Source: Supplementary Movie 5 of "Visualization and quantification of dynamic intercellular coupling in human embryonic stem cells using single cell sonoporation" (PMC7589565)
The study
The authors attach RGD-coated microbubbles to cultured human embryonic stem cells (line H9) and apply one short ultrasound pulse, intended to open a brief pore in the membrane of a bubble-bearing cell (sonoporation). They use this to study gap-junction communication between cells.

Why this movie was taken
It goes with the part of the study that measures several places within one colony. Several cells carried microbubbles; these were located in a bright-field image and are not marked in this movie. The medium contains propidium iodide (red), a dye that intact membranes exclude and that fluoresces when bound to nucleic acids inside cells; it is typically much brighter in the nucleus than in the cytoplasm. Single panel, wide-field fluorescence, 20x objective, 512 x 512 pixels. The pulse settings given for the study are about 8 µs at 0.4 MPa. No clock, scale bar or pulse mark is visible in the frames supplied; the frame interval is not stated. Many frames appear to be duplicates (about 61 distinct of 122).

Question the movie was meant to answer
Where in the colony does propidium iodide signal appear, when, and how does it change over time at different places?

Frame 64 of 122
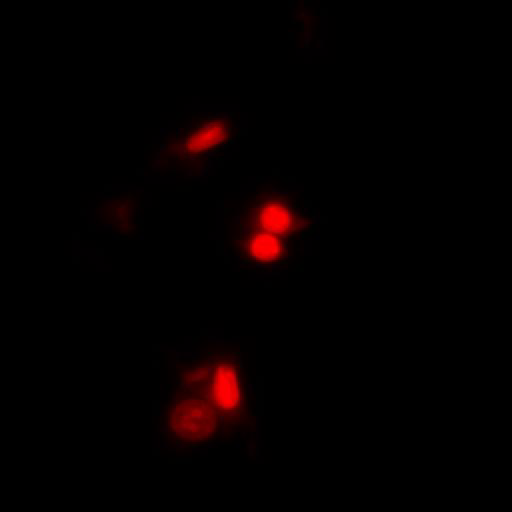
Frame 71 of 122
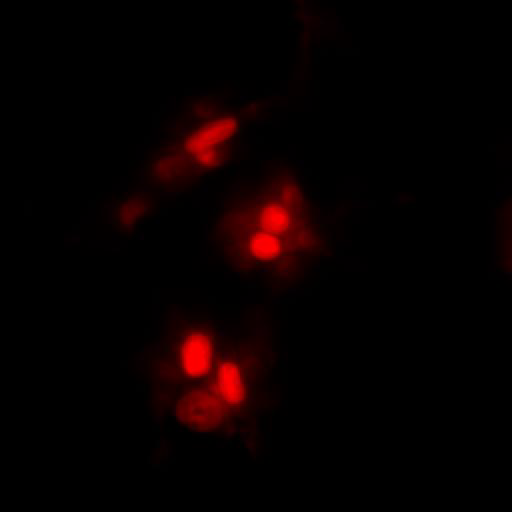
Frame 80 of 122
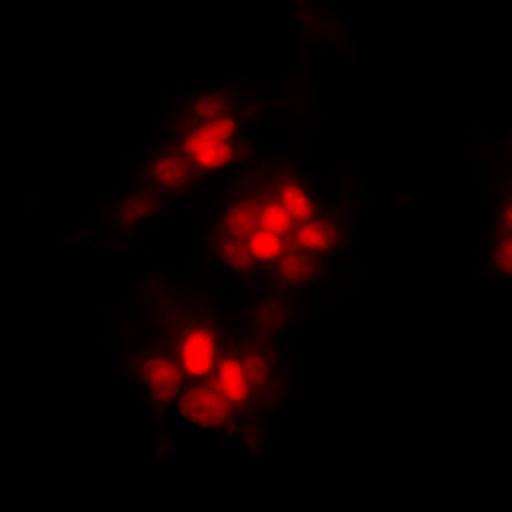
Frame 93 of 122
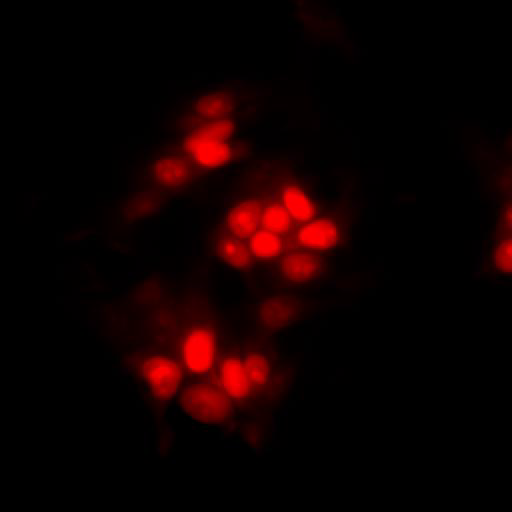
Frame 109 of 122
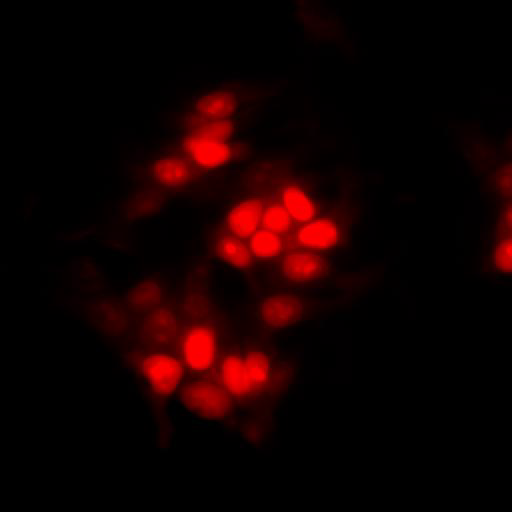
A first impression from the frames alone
One of the first-loaded nuclei levels off at a low signal although surrounded by bright cells. Frames show this nucleus stained by frame 64, yet it remains far dimmer than its two first-loaded neighbours and is overtaken by the left neighbour that stains later. It also changes from textured and round to flatter and smoother. Inference: its pore may have resealed quickly while its junctions closed, since established work shows raised calcium or low pH can close connexin channels. Alternatively its DNA is spread over a larger area, it is out of focus, or its signal is reduced by subtraction of pre-existing stain. If junctions closed here, the most injured cells would be insulated while milder cases pass dye on.

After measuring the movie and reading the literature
An early-dyed nucleus stays dim as neighbours overtake
In this stem-cell movie, 2 of 5 nuclei that stained within about 10 seconds of an ultrasound pulse were later outshone by neighbours stained afterwards; a single limited dose of dye would explain this, but neither membrane resealing nor closed cell connections was tested.

First, what is missing: no file here can test resealing, junction coupling, calcium or DNA content, and the bright nuclei are clipped. The cause is therefore untested.

What is seen: the large lower nucleus is stained by frame 64, close to the mapped position of microbubble 3. It stays dimmer than its right and upper neighbours. Its left neighbour, almost dark at frame 64, passes it at frames 76-80; a fourth nucleus passes it between frames 80 and 94. The first reader's 'levels off' is only partly right: the core dips from 121 to 101, climbs to 159 by frame 94, then creeps to 171. The upper neighbour was not fully loaded at frame 64 but filled by 68.

The total signal rises 14% with one outline and 28-65% with others. I therefore claim slow late gain, not zero inflow, and cannot separate new dye from glare or change of shape. The nucleus covers about 1.5 times the area of its right neighbour, so part of its dimness is spreading.

Counting helps to limit the claim. Of nuclei stained first, 2 of 5 in this movie, 2 of 14 in S2, 0 of 2 in S1 and 0 of 1 in S3 were outshone by later neighbours: 4 of 22. Most of the rest are clipped and could not have shown it; among the 6 unclipped it is 4. One of these, in S2, falls from 85 to 65 while a neighbour rises to 156. S2 keeps its raw background, so subtraction is not required for the effect. S4 is a crop of S2 and adds nothing independent.

The simplest reading is one limited dose of dye followed by resealing, with neighbours fed by brighter donors. The source describes roughly 5 s pores and a donor that becomes constant, and PMC5832802 reports plateaus that depend on bubble distance. Against it stand the late rise and the low overall count. Junction closure is possible in principle, but few starting junctions would look alike: the source finds coupling in 17-33% of adjacent cells. Subtracted baseline stain may also lower this nucleus by an unknown amount.

The paper shows this nucleus in Fig 6A without comment, and Figs 2-5 do not discuss such cells. What remains is a modest caution: a nucleus that stains first is not always a suitable high-concentration donor for its permeability model.

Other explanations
1. Junction closure in the injured cell, about 10%. FOR: calcium enters sonoporated cells (source text) and can close connexins (PMC7504508). AGAINST: the signal goes on rising; first-loaded cells at locations 1 and 2 sit among filling recipients. Not tested, not excluded.
2. Few working junctions from the start, about 10%. FOR: only 17-33% of adjacent cells in the source show coupling. AGAINST: no specific evidence; looks the same as rival 1 here.
3. Different nuclear dye binding, DNA content, shape or focus, about 15%. FOR: large, dim, later brighter; tilt or compaction could raise the core without new dye. AGAINST: its sum is below the clipped neighbours too; no DNA or depth measure.
4. Baseline subtraction or display scaling as main cause, about 10%. FOR: frames fade to exactly zero by 61 and pre-pulse residue (up to 18-19) lies over this area; the true subtracted amount is unknown; neighbours are clipped. AGAINST: no hole persists as the nucleus moves over 20 px; S2 shows like cases on raw background.

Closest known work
Nearest: PMC7589565 (source, opened): same movie; reports the donor plateau after a short-lived pore and uneven coupling. Left as new: some early-stained nuclei (4 of 22 counted) are outshone by later ones, which it does not discuss.
PMC5832802 (opened, keyword passages): HeLa, single bubble; dye plateaus once permeability recovers, with amplitude set by pressure and bubble distance. Same plateau; no junction transfer.
PMC7504508 (opened, keyword passages): calcium-calmodulin closure of connexins; connexin 35, no sonoporation; supports rival 1 in principle only.
PMC7933147 (opened, keyword passages): uneven response of sonicated cells; no minute-scale dye traces in the passages read.
PMC7823641, PMC12111609 (abstract openings only): calcium, ATP and cell fate; no junction closure seen there.

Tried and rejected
Gradient watershed leaked between touching nuclei; intensity watershed used instead, but its right/far-right border jumps at frame 108. Ellipse fits gave area 1635 to 1843 and sum 154k to 222k because they took in neighbours. A constant total, and true nuclear shrinkage, were dropped as shown facts because fixed cut-offs disagree. Glare: 0-1 at 35 px below the nucleus, 16-113 in valleys toward neighbours, so it may lift the upper side. The automatic count listed 6 in S5: it included the partly filled top nucleus, jumped from the elongated nucleus to its neighbour, and scored the clipped right nucleus as overtaken (248 v 254, within clipping); I corrected these by hand. It found 13 in S2 and missed the upper nucleus, added by hand to make 14. S3 is not clearly a crop of S1, S2 or S5 (match 0.89 or less). Seven literature searches found no report of sonoporation-induced junction closure.

